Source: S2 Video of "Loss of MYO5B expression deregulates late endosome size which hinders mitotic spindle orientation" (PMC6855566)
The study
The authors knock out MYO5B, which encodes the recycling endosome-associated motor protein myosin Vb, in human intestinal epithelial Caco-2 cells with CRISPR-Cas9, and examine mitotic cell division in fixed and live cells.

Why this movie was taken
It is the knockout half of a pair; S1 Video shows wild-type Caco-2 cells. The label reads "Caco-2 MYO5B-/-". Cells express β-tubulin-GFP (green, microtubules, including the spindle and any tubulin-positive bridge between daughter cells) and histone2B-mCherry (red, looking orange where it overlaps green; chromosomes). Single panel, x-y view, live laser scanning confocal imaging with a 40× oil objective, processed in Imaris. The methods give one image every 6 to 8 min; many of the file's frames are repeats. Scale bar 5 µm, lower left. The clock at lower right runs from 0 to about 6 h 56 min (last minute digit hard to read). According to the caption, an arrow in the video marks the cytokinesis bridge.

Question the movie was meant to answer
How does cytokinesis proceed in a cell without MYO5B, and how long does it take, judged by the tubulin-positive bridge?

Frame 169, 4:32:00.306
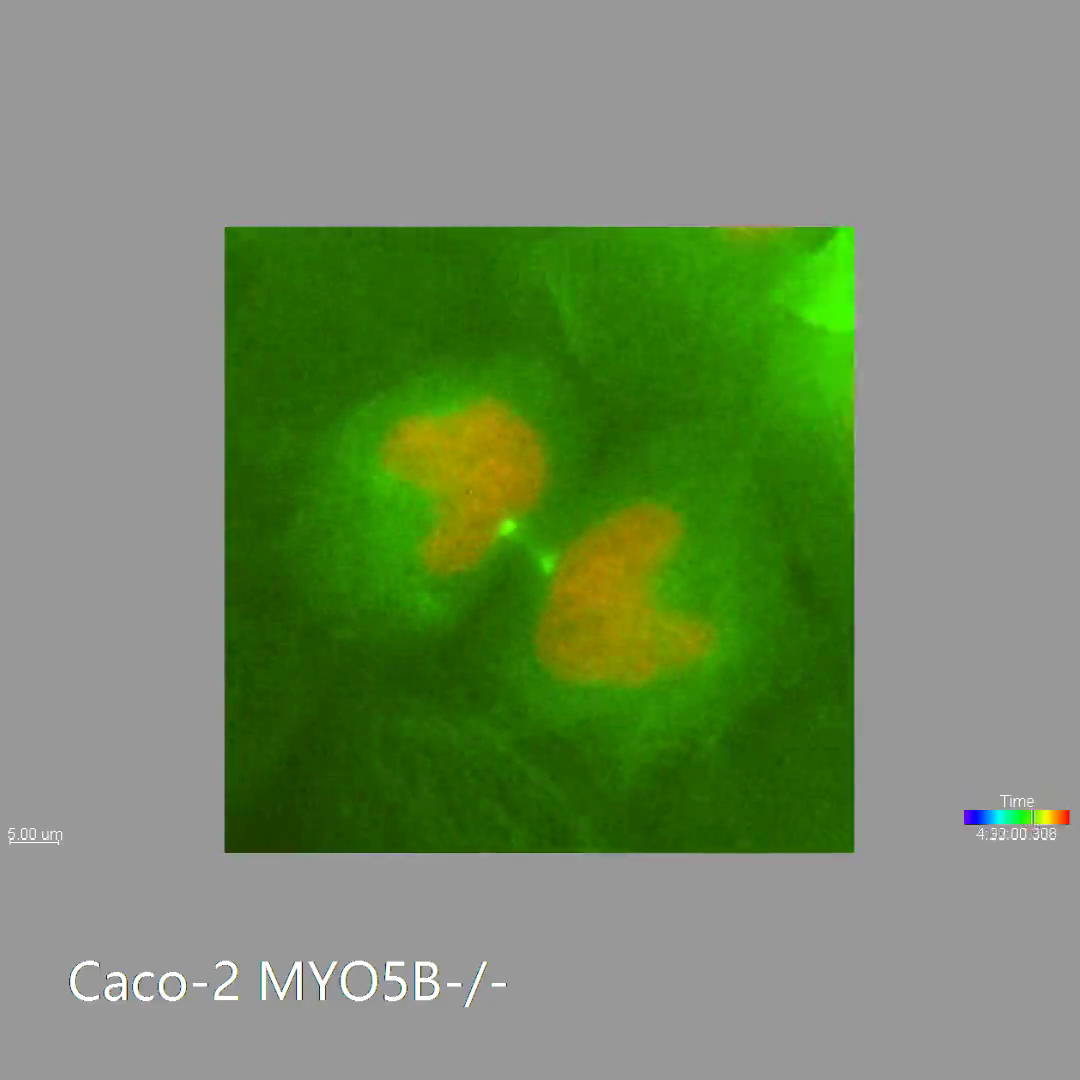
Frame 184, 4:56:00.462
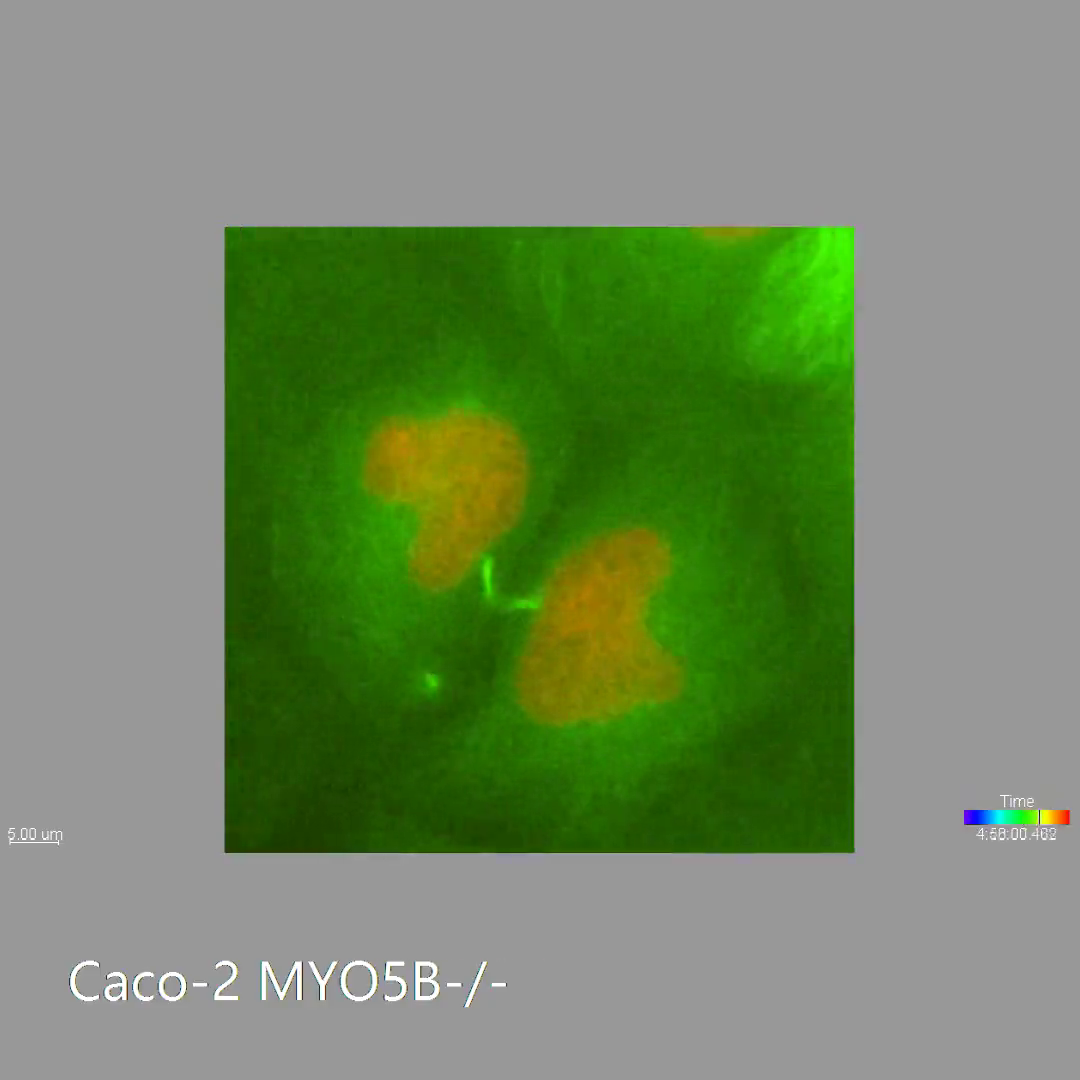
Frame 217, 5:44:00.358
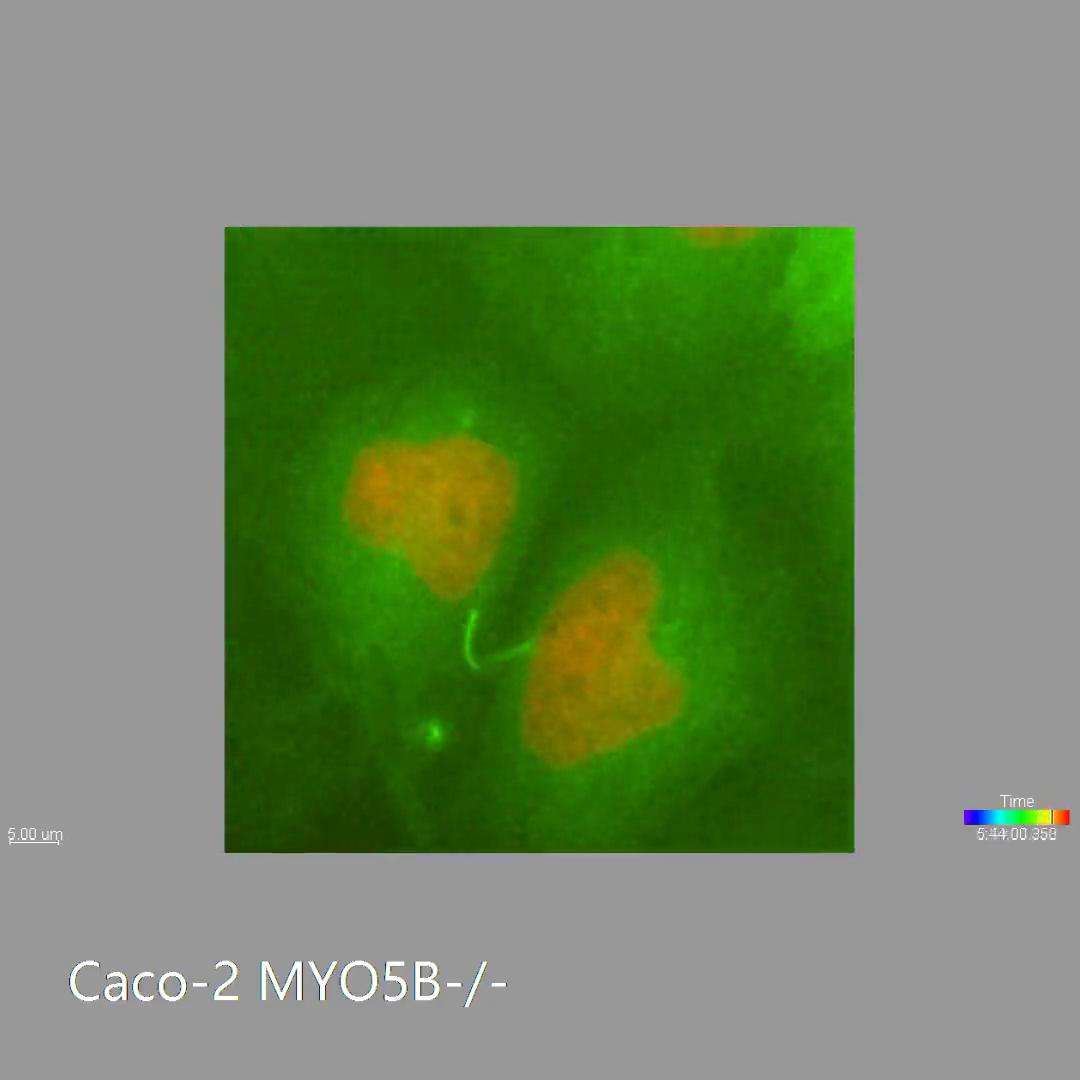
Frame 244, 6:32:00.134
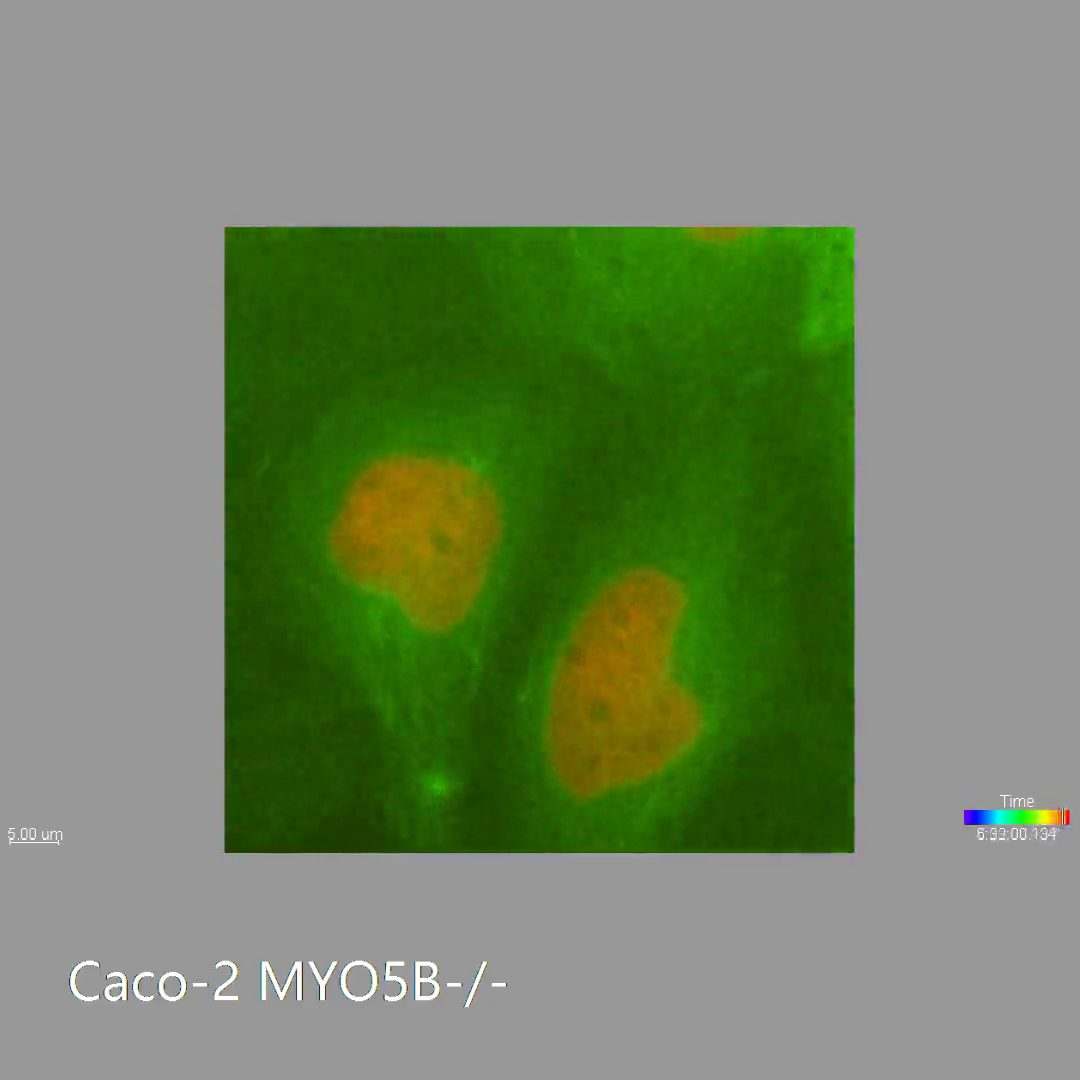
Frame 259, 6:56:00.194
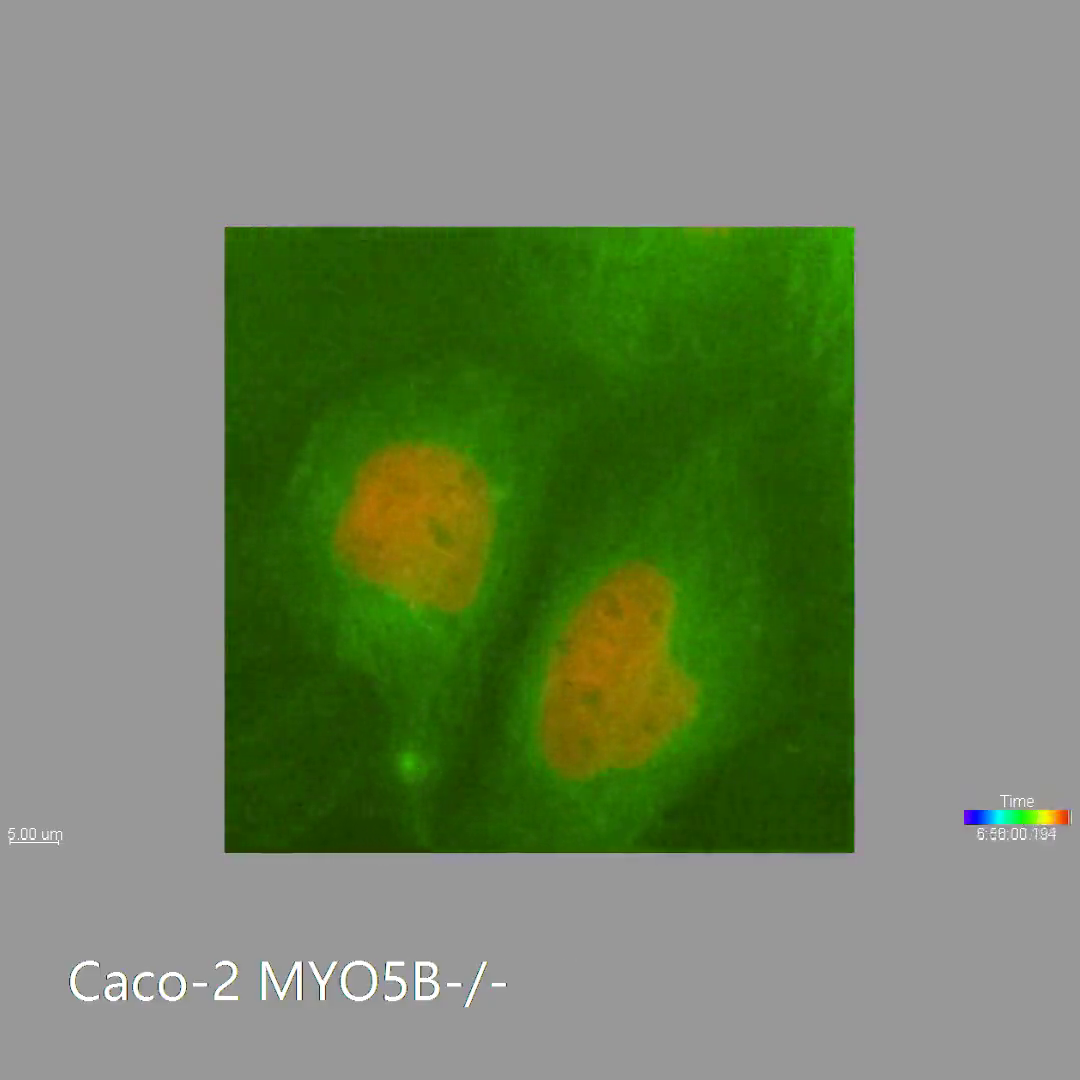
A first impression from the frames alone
Bridge stays bent and apparently slack for about 50 min while getting longer, yet keeps both microtubule flanks. Seen: from 4:56 to 5:44 the bridge is a sharp hook or smooth curve rather than a straight line. Its arms grow from about 4 to 5-6 µm as the nuclei move apart, and both remain tubulin-positive. Known: in other cultured cells, lower bridge tension favours ESCRT-III assembly and abscission. Inference: if the bridge really is slack, the long delay is not simply due to daughters pulling too hard. A supply or cutting step may be limiting, such as endosome delivery, ESCRT/spastin recruitment or an abscission checkpoint. Lengthening without straightening also suggests that the bridge grows or is drawn out of the cell bodies.

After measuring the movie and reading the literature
Bent cell-division bridge also seen in one normal cell
In one MYO5B-knockout gut cell the thin bridge joining the two daughters bends, lengthens and stays bent for about 50 minutes, but the single wild-type cell filmed bends its bridge in the same way before one side disappears, so the bend alone does not point to a cutting defect caused by losing MYO5B.

The decisive tests, cutting the bridge to measure tension and marking the cutting machinery, cannot be run on these files, and there is one wild-type cell. What follows is limited by that.

When an epithelial cell divides, its daughters stay joined by a thin bridge packed with microtubules. The first reader noticed that in one MYO5B-knockout Caco-2 cell this bridge becomes a hook, lengthens and keeps both halves for about 50 minutes, and argued that a slack but uncut bridge points to a failed cutting or supply step.

The observation holds in 7 independent images. Path/chord is 1.04-1.15 from 3:44 to 4:48, then 1.30-1.77 from 4:56 to 5:44, as the path grows from 9.3 to 11.9 µm and the nuclei separate. Shifting the endpoints does not remove it. At 5:52 the right half has gone, so the stated range is one image too long; the left half fades later.

The inference does not hold. The reader named bent bridges in wild type as a refutation, and the one wild-type cell shows one: path/chord climbs from 1.02 to 1.49 while the nuclei move apart, then one half disappears. Across all movies 3 of 4 traceable bridges bend: 1 of 1 wild type and 2 of 3 knockout, the third staying near-straight until it fades. Bending is thus neither knockout-specific nor obligatory.

Timing also points away from the bend: about 104 against 24 min pass before it, and 56 against 24 min after it, in knockout and wild type. In the reader's favour, the bent stage is about twice as long in the knockout. With one cell each, neither difference can be assigned to MYO5B.

Whether the bridge is slack is untested, and signs conflict. The knockout nuclei step apart by 1.25-1.5 µm when the right half vanishes, but wild-type nuclei do not, later steps reach 0.73 µm, and the remaining half does not spring back. One fixed knockout cell has a V-shaped bridge with its apex on a ZO-1 vertex, so anchoring is plausible but unproven. Shear from neighbours and tilt in depth remain open.

The paper measures only duration, yet Fig 2B prints the bend and the single remaining half in this very cell. Bent tubulin bridges shortly before abscission are described in normal HeLa cells (PMC9730121). What is left as new is small: in Caco-2 cells the bend develops while daughters move apart.

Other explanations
1. Truly slack bridge with a failed cutting or supply step (first reader), about 10%. For: bent for 48-56 min against about 24 min in the one wild-type cell, and 10-15 min from compression to abscission in HeLa (review PMC9730121); no spring-back of the remaining flank. Against: wild type bends too, flank loss does follow, and the knockout nuclei step apart at flank loss. Untested: no tension, ESCRT, spastin or Rab11 readout.
2. Bridge pulled into a V around a fixed point, about 30% (can be true together with the best explanation). For: sharp corner and straight right arm at 5:44, 1 fixed cell with apex at a ZO-1 vertex, 1.25-1.5 µm nuclear step (1 of 1 knockout event). Against: smooth U at 5:28; no recoil of the remaining flank at 8-min sampling; no such nuclear step in wild type at flank loss (213.4, 214.7, 213.0 px); later steps of up to 0.73 µm show that nuclei also move without a cut.
3. Passive shear by neighbours as trigger, about 25%. For: unequal nuclear shift just before the bend as a bright neighbour appears at upper right (supplied frames 169-192). Against: no such trigger was identified in wild type, though it was not measured there in the same way.
4. Projection: a bridge tilted in z turning into plane, about 20% as contributor to the apparent lengthening. For: early bridge looks like two dots, single x-y view. Against: both flanks sharp and continuous while bent. Untested without a z-stack.
5. Image or tracing artefact, below 3% for the main cell; perhaps 20% for the faint S4 hook.

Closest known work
Nearest, opened (passages): PMC9730121, review. In unperturbed HeLa cells daughters stop moving apart about 10 min before abscission, then approach; the tubulin bridge is compressed, bent bridge microtubules are taken as tension release, CHMP4B polymerises within 10 min and abscission follows in 10-15 min. Same: bent tubulin bridge before loss of a flank. Different: here the nuclei move apart while it bends, the bent phase is about 24 min (1 wild type) and 48-56 min (1 knockout), and there is no tension or ESCRT marker. The primary papers it cites (Lafaurie-Janvore 2013; Andrade 2022) were not opened.
Opened (passages): PMC5117205. In epithelial cysts asymmetric furrowing places the midbody at the apical membrane. Same: polarity sets midbody position. Different: no bridge shape or MYO5B.
Abstract opening only: PMC3909275, septins drive bridge elongation; PMC10908825, microtubule cut and membrane cut are separate events, so flank loss is not proof of abscission.
Left as new: only the detail that the bridge lengthens and bends while the daughters move apart in Caco-2 cells, and the unproven timing split below.

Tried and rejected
Knockout-specific hook: rejected, 1 of 1 wild-type cell reaches 1.47-1.49. Bending as an obligatory stage: rejected, knockout S3 stays at 1.03-1.10. No spring-back as proof of slack: rejected, 8-min sampling is too slow. Nuclear step as proof of tension: rejected, it is one event, is absent in wild type, and later steps reach 0.73 µm. Path/chord alone as detector: rejected, displaced background traces reach 2.03 (2.24 in wild type); contrast is needed. First nuclear segmentation included the frame border; redone. The sharpness spike at 5:12-5:20 is the drawn arrow. A check returned no output; it was rerun with cropped tracing as a check. Absolute arm lengths are not relied on because scale bars disagree. Eight literature searches returned no report of bridge bending in MYO5B-null cells other than the source paper's own images.

